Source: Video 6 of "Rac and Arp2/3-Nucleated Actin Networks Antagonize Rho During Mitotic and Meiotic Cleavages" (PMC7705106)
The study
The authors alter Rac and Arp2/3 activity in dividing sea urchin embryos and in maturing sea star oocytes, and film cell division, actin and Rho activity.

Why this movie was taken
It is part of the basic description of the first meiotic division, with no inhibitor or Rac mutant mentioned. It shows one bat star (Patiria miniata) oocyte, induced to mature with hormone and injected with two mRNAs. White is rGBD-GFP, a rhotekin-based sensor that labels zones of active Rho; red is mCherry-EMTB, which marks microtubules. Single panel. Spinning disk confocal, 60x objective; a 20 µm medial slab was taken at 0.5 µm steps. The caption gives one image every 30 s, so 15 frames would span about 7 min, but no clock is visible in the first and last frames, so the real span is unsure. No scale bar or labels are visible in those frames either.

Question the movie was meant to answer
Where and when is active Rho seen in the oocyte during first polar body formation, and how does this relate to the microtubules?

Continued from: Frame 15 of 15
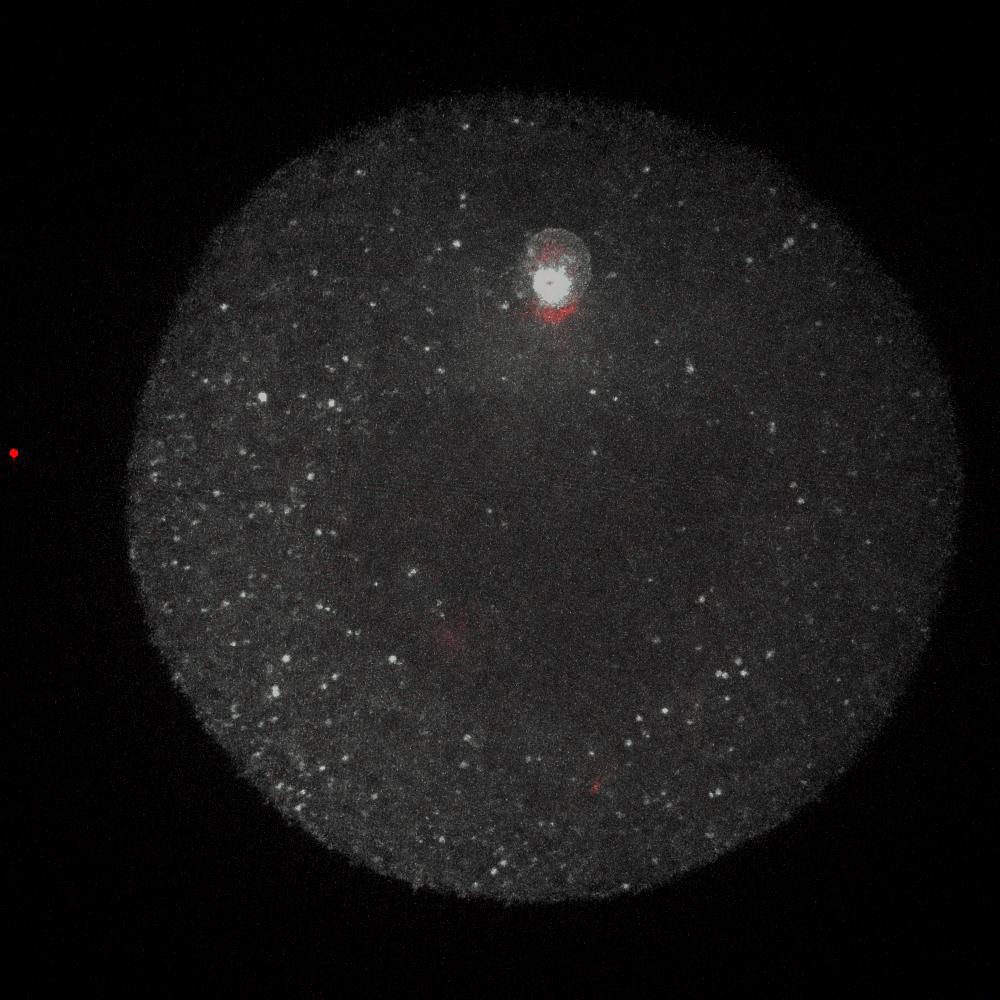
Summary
The oocyte appears to use two overlapping Rho responses: a broad, brief cortical activation and a lasting local zone beside the spindle. Times assume 30 s per frame. At 0 min (frame 1), EMTB marks a compact spindle without a distinct Rho zone. By 1–2 min (frames 3–5), Rho patches rise on all sides of the imaged cortex and cluster around the spindle's outer end, leaving a gap over its tip. EMTB thins in the spindle's middle (frames 5–7), which fits anaphase. Distant activity fades from about 3 min, while the local zone becomes a closed collar by 4 min (frame 9). The collar nearly closes by 5 min (frame 11), then shrinks to a bright disc at the neck of a distinct polar body by 7 min (frame 15).

From other work on sea stars, falling Cdk1 activity probably starts Rho activation and actomyosin pinches off the polar body (PMC5636809); spindle-derived Ect2 cues probably localize it, and RhoGAPs or contractility feedback switch it off. None of these was imaged. Chromosome separation and abscission remain unproven. These frames are also filed under a second caption, which names the Arp2/3 marker ArpC1-GFP; persistent signal at the neck and a weakly labelled polar body match the study's other rGBD oocytes, so the Rho reading is probably right.

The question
The movie answers this clearly for the sequence and position of Rho, but only partly for its relation to microtubules. Active Rho first appears in patches across the imaged cortex (frames 3–5), then concentrates around the outer spindle (frames 5–7). It forms a ring encircling a Rho-poor area that contains EMTB (frame 9), and nearly closes over an EMTB trace (frame 11). Finally it persists at the neck, between EMTB in the polar body and a crescent on the oocyte side (frames 13–15). This shows close spatial association, not that microtubules position Rho. The projected slab, oblique view, saturated rGBD that can hide EMTB, and uncertain frame interval limit depth, contact and exact timing.

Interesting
First, Rho rises almost together around the imaged cortex, within about 20 s, but falls first away from the spindle and up to about a minute later near it. A known contraction wave would take minutes to cross the oocyte (PMC5636809), so its trailing edge may be more visible here than its front. The spindle may also locally resist a global shutdown. I am fairly confident of the pattern, not the cause. Depolymerizing microtubules, or displacing the spindle, while imaging Rho and Ect2 would test this.

Second, a Rho-poor patch over the outer spindle end precedes the closed ring (frames 5–9). It could become the protruding cap, perhaps holding Cdc42, which promotes polar body protrusion in mouse oocytes (PMC3690527). In sea stars, protrusion does not need Rho-driven contractility (PMC5636809), so the cap may have its own driver. I am moderately confident, because the oblique projection could exaggerate the gap. Imaging Cdc42 with Rho en face, and inhibiting Cdc42, would test it.

Third, the ring's opening closes quickly (frames 9–11), then lingers as a point while Rho stays bright at the neck. Compacted midzone microtubules may resist closure or sustain Rho. My confidence is low, since EMTB at the point becomes undetectable by the end, and resolution and saturation limit the apparent opening. Faster three-dimensional imaging with a midzone marker, followed by laser cutting of the bridge, would test it.

